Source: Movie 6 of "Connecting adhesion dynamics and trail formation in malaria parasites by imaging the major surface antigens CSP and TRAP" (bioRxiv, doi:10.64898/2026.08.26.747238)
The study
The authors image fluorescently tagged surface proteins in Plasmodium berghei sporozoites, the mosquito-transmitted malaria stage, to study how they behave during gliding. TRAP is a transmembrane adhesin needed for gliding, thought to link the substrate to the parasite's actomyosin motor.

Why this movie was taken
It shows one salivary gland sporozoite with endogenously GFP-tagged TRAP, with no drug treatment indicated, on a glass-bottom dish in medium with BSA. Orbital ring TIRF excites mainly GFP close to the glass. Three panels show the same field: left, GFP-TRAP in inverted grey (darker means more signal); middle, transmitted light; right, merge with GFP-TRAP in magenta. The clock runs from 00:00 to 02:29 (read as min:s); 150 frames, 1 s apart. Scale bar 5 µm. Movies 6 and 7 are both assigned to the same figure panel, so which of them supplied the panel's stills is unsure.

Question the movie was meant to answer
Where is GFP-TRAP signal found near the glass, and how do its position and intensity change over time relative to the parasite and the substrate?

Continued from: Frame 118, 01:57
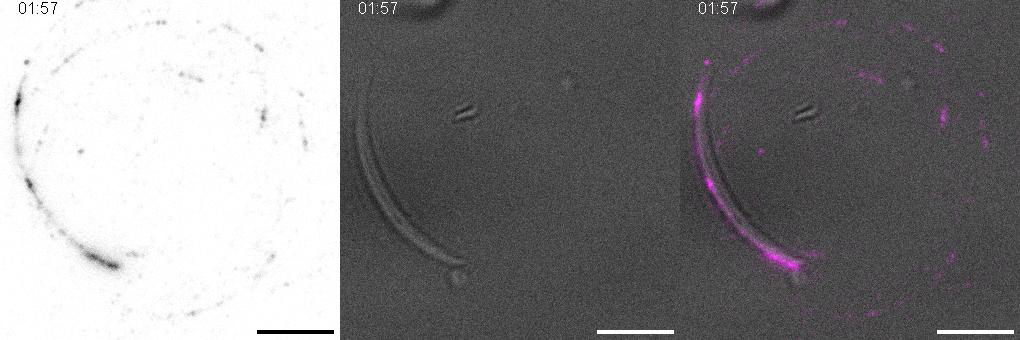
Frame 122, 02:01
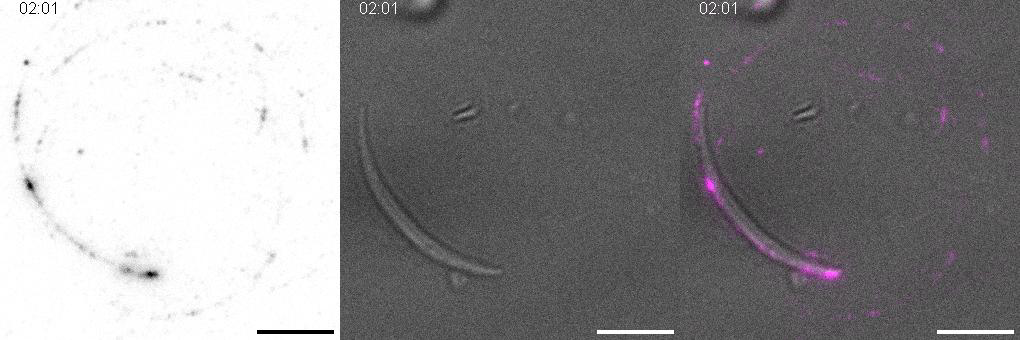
The sporozoite divides its frontal TRAP pool without handing either part to the glass. From 01:58 the patch has two lobes about 1.3–1.5 µm apart, and both advance with the tip by about 2.3 µm. A split within the patch is therefore not proof of anchoring. The pool blurs at 02:00, then the leading lobe becomes small and intense at 02:01 while the rear one stays weak. This probably reflects the very tip pressing down, with new secretion or forward gathering of TRAP as alternatives. Gliding stays steady at about 0.6–0.7 µm/s.

The blurred rear spot, still about 10 µm behind the tip, catches the anchored spot deposited around 01:53 and merges with it by 02:00–02:01. That site has not moved, so its stronger signal probably reflects overlap again.

The older anchored site fades abruptly to a broken streak at 02:00–02:01, just as the tapering tail reaches it. This timing supports TRAP detaching from the glass, or leaving with the membrane, when the tail withdraws, with a remnant left behind.

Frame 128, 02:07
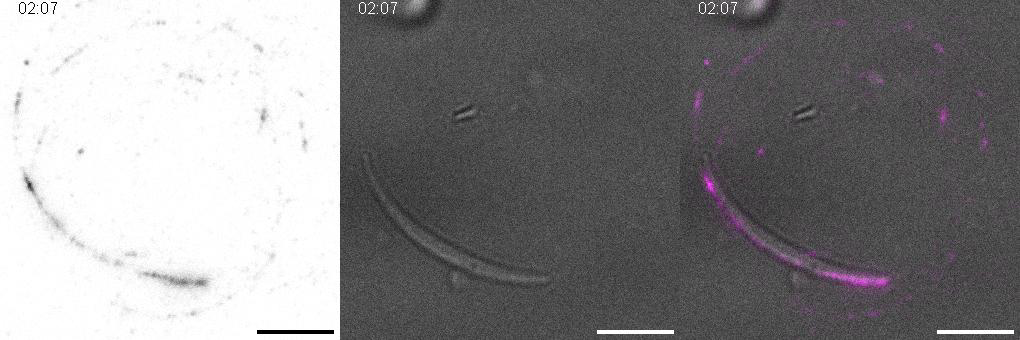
The sporozoite pulls its two frontal TRAP lobes into one contact, carries it forward, then begins to stretch it. By 02:03 the lobes form a uniformly dense patch about 2.5 µm long, whose two edges advance together until 02:05. The rear edge then holds its place while the tip advances, drawing the patch out to about 4 µm and weakening it by 02:07. This resembles the start of earlier handovers, with the rear TRAP probably gripping the glass first, but no streak has separated. The dimming could be spreading, slight lifting or both. Gliding dips from about 0.7 to 0.4 µm/s as the compact patch forms, then recovers as it stretches; drag could explain this, but the change is small.

The blurred rear spot pulls out of the merged signal from 02:03 and by 02:07 lies about 3 µm beyond the fixed site, still roughly 10 µm behind the tip. This passage confirms overlap at 02:01 and again separates mobile from anchored TRAP. The tail has now cleared the older site, leaving a weak remnant on the glass.

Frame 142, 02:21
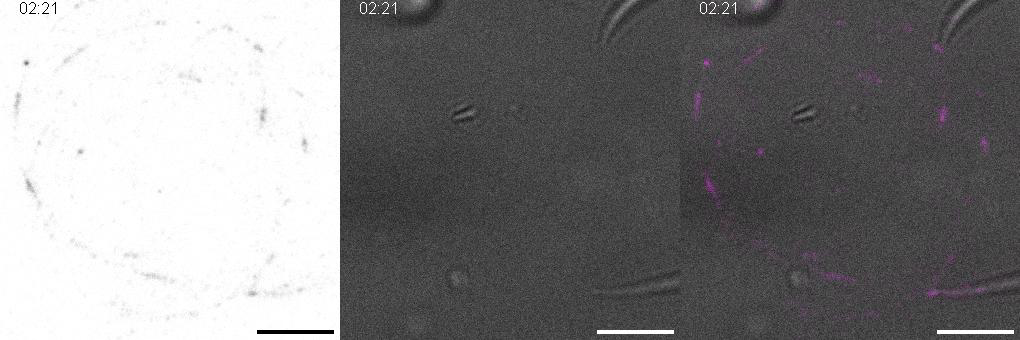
The sporozoite completes the handover that began with the stretching at 02:07 and frees its tail at the same time. By 02:09 the rear of the frontal TRAP patch is a fixed streak, and the tip runs ahead with only a small spot. Meanwhile the site anchored around 01:53 loses nearly half its signal between 02:07 and 02:09, as the tail reaches it, and by 02:10–02:11 the tail is moving off at about 1.8 µm/s. Gliding rises from about 0.4–0.7 to 1.3–1.7 µm/s, so the burst could come from either grip yielding. By 02:12 the front has rebuilt a beaded patch about 4 µm long. Its rearmost bead then stays fixed while the rest leaves the field with the tip, so the front cannot be judged after about 02:14.

The blurred rear pool overlaps the streak around 02:12–02:13, then passes it and the anchored bead at the cell's gliding speed, confirming that it travels with the parasite. The streak fades as the tail passes it at 02:16–02:19, leaving a weak trail. By 02:21 the bead lies at the tail tip, already weaker, and the curved rear has straightened toward it, as if the tail were held there.

A second crescent-shaped cell, probably another sporozoite, enters without clear TRAP signal, presumably above the glass.

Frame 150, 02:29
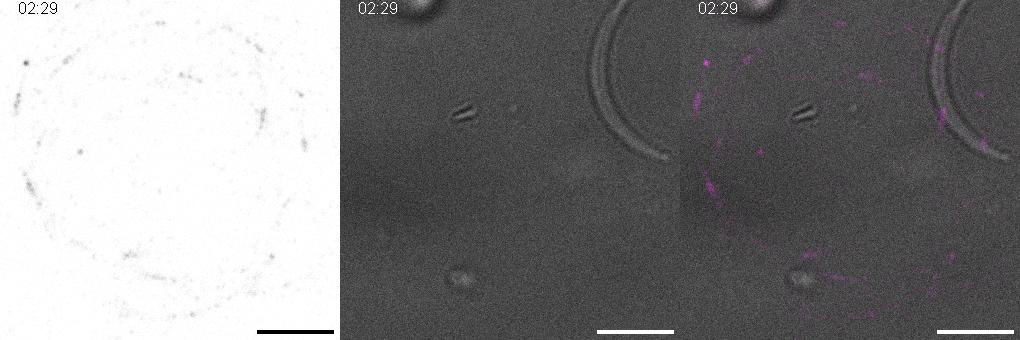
The first sporozoite leaves the field and strands its last TRAP on the glass. Its tail withdraws about 2.4 µm between 02:21 and 02:22, and the bead at its tip drops sharply, leaving only a faint trace by 02:24. This again fits partial release on tail withdrawal. Deposits already clear of the parasite stay in place with little change, so much of the stranded TRAP is stably attached.

The second crescent advances about 10 µm along its own curve, turning the same way as the first. It starts slowly, reaches roughly 2 µm/s around 02:25–02:26, then eases. No TRAP patch travels with it, and deposits beneath it neither shift nor clearly brighten. Its visible portion is probably above the evanescent field, perhaps driven by contacts outside view, although low surface TRAP or passive drift remain possible. If it is raised, its retained curvature means straightening is not a necessary sign of lifting, a cue I used for the first cell.

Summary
The sporozoite glides in circles, tip first, leaving TRAP fixed to the glass under its front and sliding its body over it. A dense patch, usually about 3 µm long, travels with the tip (00:40, 01:39) and is probably largely TRAP stored in micronemes. Part of the frontal TRAP repeatedly stops on the glass (about 00:16, 00:26, 00:31, 00:44, 01:11, 01:25, 01:53, 02:09), ends up under the tail, drops as the tail withdraws and leaves a weak trail. The tail can be held at such a site, pulled straight, and then spring free (00:31–00:33, 01:24–01:25, 02:21–02:22). The front also loses and regains TRAP signal (00:17–00:21, 00:55–01:08, 01:16–01:23), with contrast changes showing that it lifts and lands. A blurred rear spot keeps pace with the cell. Speed ranges from about 0.3 to 2 µm/s and does not simply follow frontal TRAP. In the standard model, TRAP links the substrate to actin that myosin drives rearward; this fits, but neither motor nor force was seen. A second, probable sporozoite shows no clear TRAP signal at 02:29.

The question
The movie answers this clearly for position and partly for intensity. Near the glass, TRAP is found in a frontal patch, streaks and spots under the body, a blurred rear spot and trails. The frontal patch and rear spot mostly move with the parasite. Anchored TRAP stays fixed to the glass and so moves rearward relative to the cell: the 01:49 core becomes the streak of 01:52, then a separate fixed spot by 01:53. At anchored sites the signal peaks under the front, usually settles to a plateau under the body, and falls to roughly half to two thirds as the tail passes. What remains fades slowly, like an isolated old deposit that loses about 70% over the movie, so bleaching may explain much of that later loss. TIRF cannot separate membrane height from TRAP amount, or stored from surface TRAP, secretion or cleavage.

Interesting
1. Two TRAP pools ride with the cell, one at the tip and one about 10 µm behind it that passes anchored sites (about 01:28, 01:56, 02:07). Both are probably mainly internal: TRAP is stored in micronemes that spare the nucleus (PMC12583564), a microneme protein lies at both sporozoite ends (PMC4948853), and little TRAP is normally on the surface (PMC3406075). I am confident that they move with the cell, less sure where they lie. Antibody against TRAP's outer domain on unpermeabilised cells, plus organelle markers, would test this.

2. The tail's release may set the pace. Gliding fell while the tail was held (00:26–00:30) and jumped to about 1.8 µm/s when it let go; the burst at 02:08 also coincides with a rear release, but that at 02:01 brought no burst. Sporozoites with uncleavable TRAP stick at their rear (PMC3406075). Cleavage, detachment or removal with pulled-out membrane could explain the loss of TRAP. The timing is well supported, the mechanism is not. Cleavage-resistant TRAP, or separate tags on its outer domain and tail, could distinguish these.

3. The cell keeps moving while its front is raised (00:19, 01:16–01:20), so rear contacts may sustain gliding. I am moderately sure, since weak contacts could be missed. Interference reflection or traction force imaging alongside TIRF would test it.

